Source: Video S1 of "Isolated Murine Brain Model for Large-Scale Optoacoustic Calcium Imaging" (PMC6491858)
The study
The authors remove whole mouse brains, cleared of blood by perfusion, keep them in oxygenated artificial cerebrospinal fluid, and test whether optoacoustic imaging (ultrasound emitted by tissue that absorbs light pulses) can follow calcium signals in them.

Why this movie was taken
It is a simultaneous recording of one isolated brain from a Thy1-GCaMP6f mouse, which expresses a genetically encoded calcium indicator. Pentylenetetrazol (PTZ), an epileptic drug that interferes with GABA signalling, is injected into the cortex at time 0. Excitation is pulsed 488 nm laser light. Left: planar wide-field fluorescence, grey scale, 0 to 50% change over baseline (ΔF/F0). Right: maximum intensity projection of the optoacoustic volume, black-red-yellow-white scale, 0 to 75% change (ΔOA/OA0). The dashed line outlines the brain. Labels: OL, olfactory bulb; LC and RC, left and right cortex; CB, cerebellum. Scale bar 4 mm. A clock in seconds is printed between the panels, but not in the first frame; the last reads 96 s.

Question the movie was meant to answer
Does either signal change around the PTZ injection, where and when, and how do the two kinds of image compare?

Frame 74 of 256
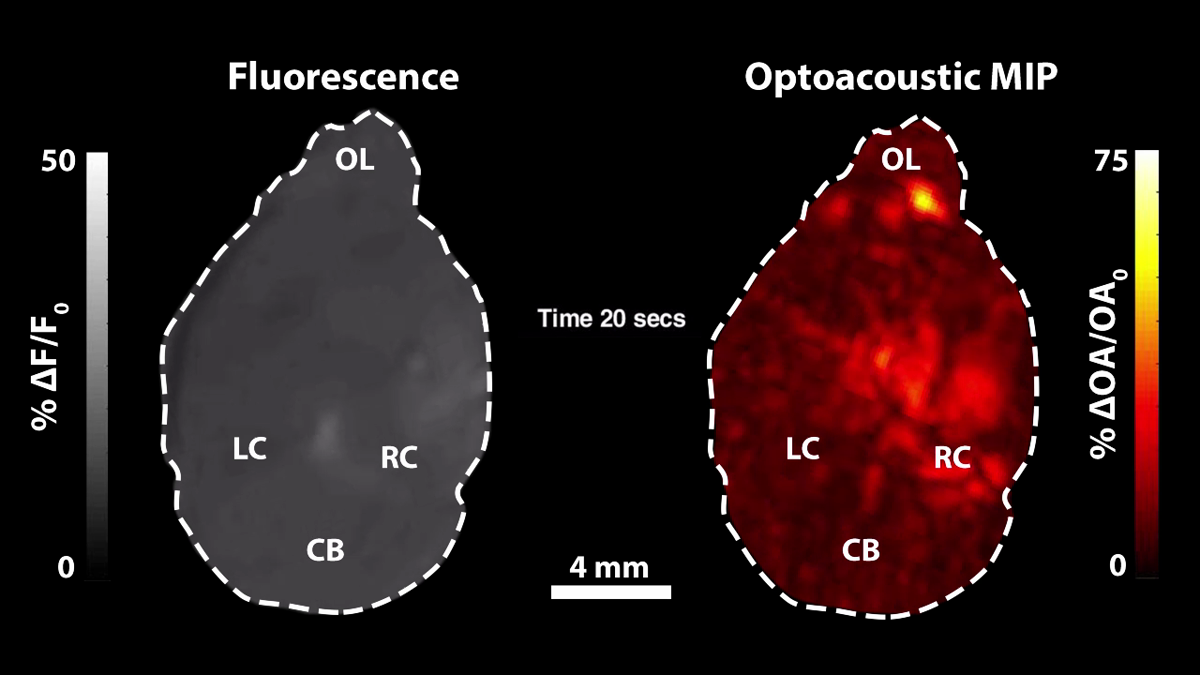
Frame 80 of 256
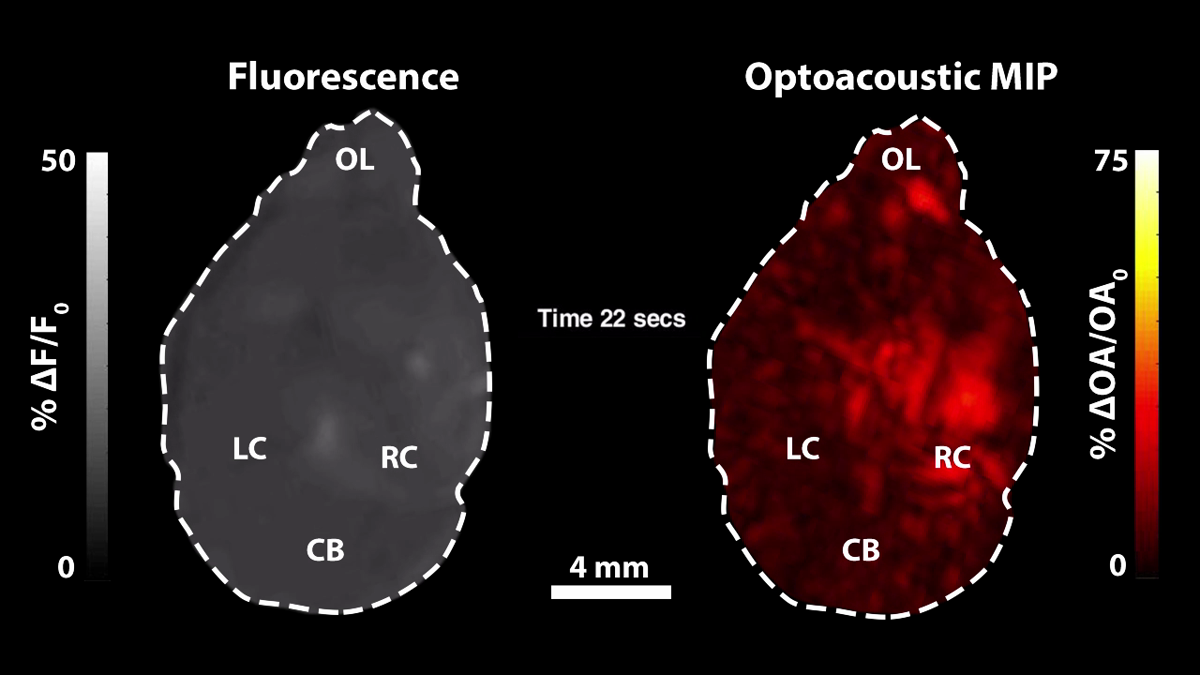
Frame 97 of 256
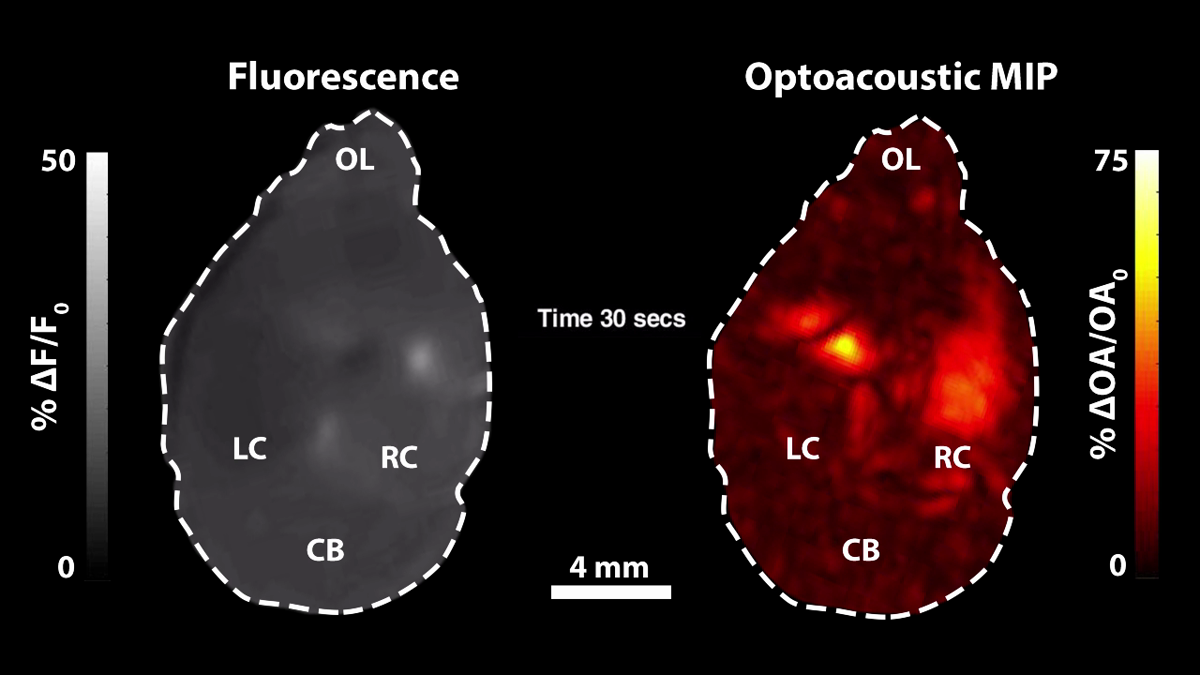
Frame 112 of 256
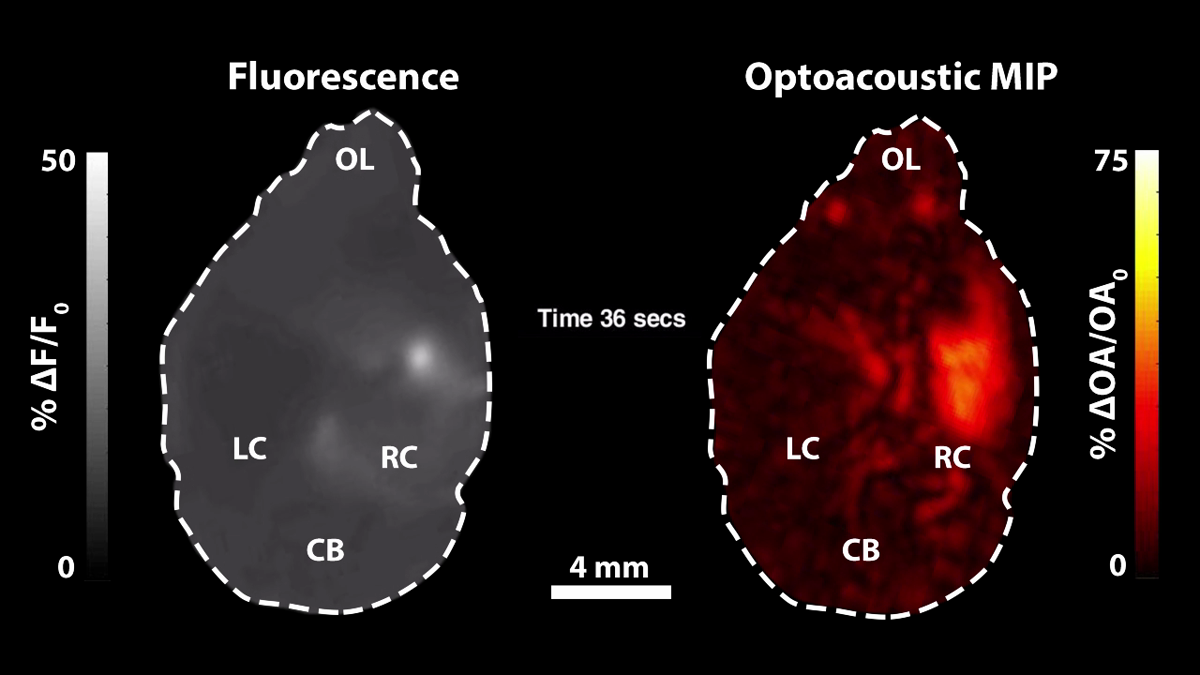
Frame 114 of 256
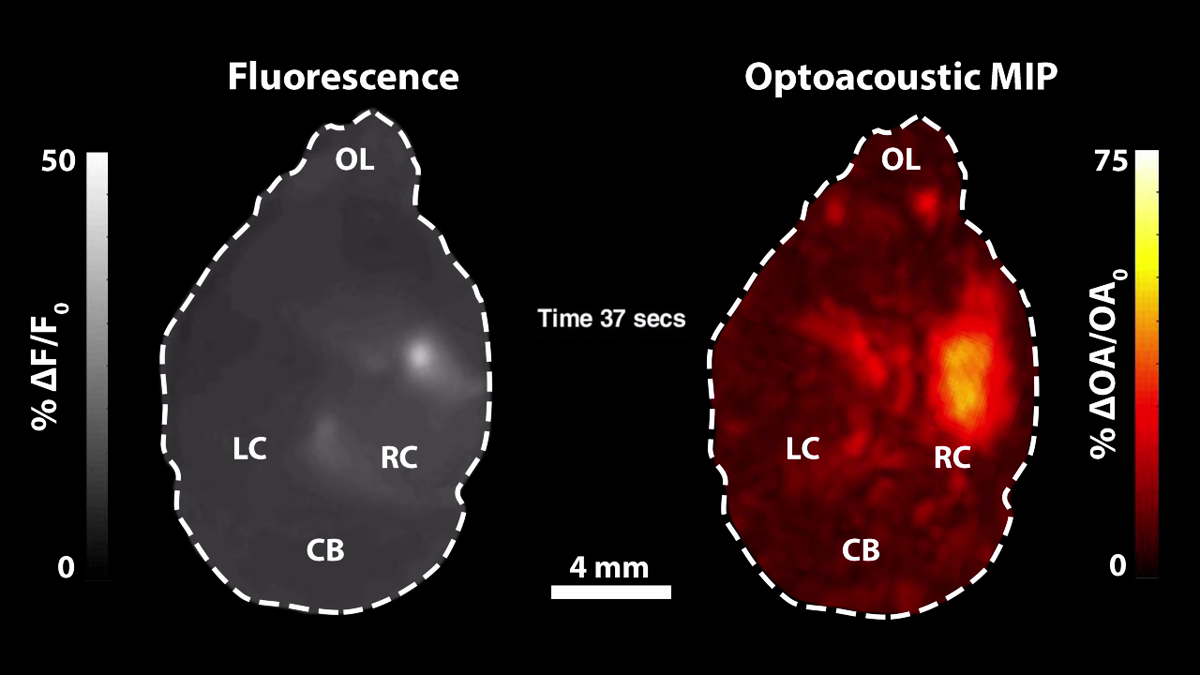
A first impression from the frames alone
Paired optoacoustic foci run along an oblique line that is visible before they arrive. A thin oblique optoacoustic band from anterior left cortex to the midline is already faint at 22-26 s (frames 80-88). A bright focus forms on it by frame 95, becomes a tight doublet with a narrow dark gap (frames 97 and 103), moves toward the midline at about 0.5 mm/s and breaks up by frame 110. A weak band stays on the same line afterwards. Travel along an existing line suggests confinement to a structure such as a perfusion-emptied vessel, a fissure, a ventricle or fibre tract, or the needle. In a blood-cleared brain, a moving plug of leftover red cells, injectate or a bubble is a strong candidate. A red-cell plug would absorb 488 nm light, giving a bright optoacoustic signal and no fluorescence gain. An ictal wave could also move this fast, but a compact doublet with a sharp gap is unusual for one. The doublet may instead come from bipolar ultrasound reconstruction of a moving edge. This is the most striking event outside the injected cortex.

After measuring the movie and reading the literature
Moving paired spot in isolated brain, probably not neural
About half a minute after a convulsant was injected into one isolated mouse brain, a bright pair of spots slid from the left front of the brain toward the midline in the sound-based image; a separate faint bright-dark pair moved in a similar direction in the fluorescence image, and a moving physical thing fits better than nerve activity, although its identity is untested.

What cannot be tested comes first: with one projected movie of one brain, the cause of this event cannot be proved.

The event itself is real. About 27-35 s after injection a compact optoacoustic focus appears over the anterior left cortex, splits into a brighter leading and weaker trailing lobe, moves to the midline at about 0.5 mm/s and breaks up. All 4 track points rise 10-15 noise SD. It happens once in 256 frames. The faint oblique band is also real: its contrast before the event is about three times the pre-injection value. The later band is displaced, so that part of the first reader's claim holds only partly.

The fluorescence panel contains its own travelling pair, dark in front and bright behind, which the first reader missed. It moves from about frame 76 to 110 at 0.28 mm/s in a similar direction, and no random track out of 3000 scored as high. It begins before the optoacoustic focus, so 'visible before they arrive' may describe a process already under way. But the two pairs are not at the same place. Under the printed registration, fluorescence is flat at 4 of 4 points of the optoacoustic track, so the first reader's 'no fluorescence gain' holds locally. That both belong to one disturbance is my inference from timing, direction and common end; the panels were aligned by hand.

Is it nerve activity? The speeds are near that of mouse focal seizures, 0.48 mm/s, and the fluorescence trail fades as an indicator might. Against this, the movement starts opposite the drug and goes toward the injected hemisphere. Measured by one rule, the optoacoustic rise (32-51 points) is as large as in the injected cortex (30-32), while fluorescence gains only 5-9 points, and none on the optoacoustic track, against 72 at the injection. Depth could explain some of this.

A moving physical thing is the better reading, about 70%: bubble, fluid front, debris or leftover blood. I withdraw the withdrawn-needle version as a favourite: neither line meets the injected spot, and there is no earlier streak on the fluorescence track. Bubbles in the oxygenated fluid and injection-phase artefacts in the same method are on record, but not for this run. The dark gap may be one mover split by limited-band reconstruction; untested.

The paper does not describe the event. Small left-cortex rises near 30 s in Figure 7F/L cannot be matched to it, and its two-point controls could miss such a mover. It is most likely a preparation artefact, and a caution against reading every change here as calcium.

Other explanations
A. Red-cell plug or debris in an emptied vessel or fissure (first reader), about 25%, within the class above. For: strong 488 nm absorption, band already present, no fluorescence gain at 4 of 4 OA-track points. Against: it does not explain the fluorescence pair, unless that is a separate event; the brain is superfused, not driven through vessels.
B. Calcium or ictal wave, about 15%. For: 0.28-0.5 mm/s is close to seizure spread of 0.48 mm/s; the fluorescence pair leaves a slowly fading trail and a leading dip could be surround inhibition. Against: begins opposite the drug and moves toward the injected hemisphere, compact OA doublet without trail, contrast mismatch, ketamine. A deep source could explain weak fluorescence; untested.
C. Two unrelated coincident events, one per channel, about 10%. For: no co-location, different speeds. Against: same half minute, similar direction, same end.
D. Nothing moving (pure reconstruction or display fault), about 5%. Against: smooth motion over 17 frames. A milder form, one mover split into two lobes by band-limited reconstruction (0.1-6 MHz, partial coverage) or rectified difference display, may explain the GAP; untestable in a projection.
E. Spreading depolarisation, unlikely: 17-30 mm/min here against 2-5 in a retrieved abstract.

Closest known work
PMC6059886 (passages opened), nearest: same optoacoustic neuro-tomography approach in zebrafish; injection phase caused image artefacts and was excluded from graphs; negative OA values attributed to limited coverage and bandwidth. Same: injection-period and reconstruction artefacts. Differs: no travelling doublet. Left as new: only the description of this one moving doublet and the separate fluorescence pair.
PMC6491858 (opened, source): shows the movie, does not describe the event.
PMC5550430 (passages): mouse focal seizures spread at 0.48 +/- 0.03 mm/s. Same speed; differs in spreading from the focus, in vivo.
PMC8343016 (passages): 4-AP seizures reach contralateral cortex after ipsilateral spread. Differs: not a compact body moving the other way.
PMC8725790 (abstract only): microbubbles flowing in an absorber-filled vessel phantom cause photoacoustic fluctuations.

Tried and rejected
Peak search swamped by printed labels, redone with masks. Wrong scale bar in a check, corrected in a check. Raw fluorescence extrema found only static spots; local background removal showed the moving pair, then confirmed against 3000 random tracks. Brain shift at the event's end: rim step of +8.7 at frames 111-112, but similar steps at frames 15, 49 and 170, so not evidence. Needle-track idea: the profile across the fluorescence track before injection is a gradient, not a streak, and neither line hits the injected spot, so dropped. Matching movie traces to Fig 7F/L failed. A constant offset between channels fails because speeds differ. OA dips of 6-14 SD on the fluorescence track are not interpreted: OA was still falling from its post-injection surge in the reference frames.

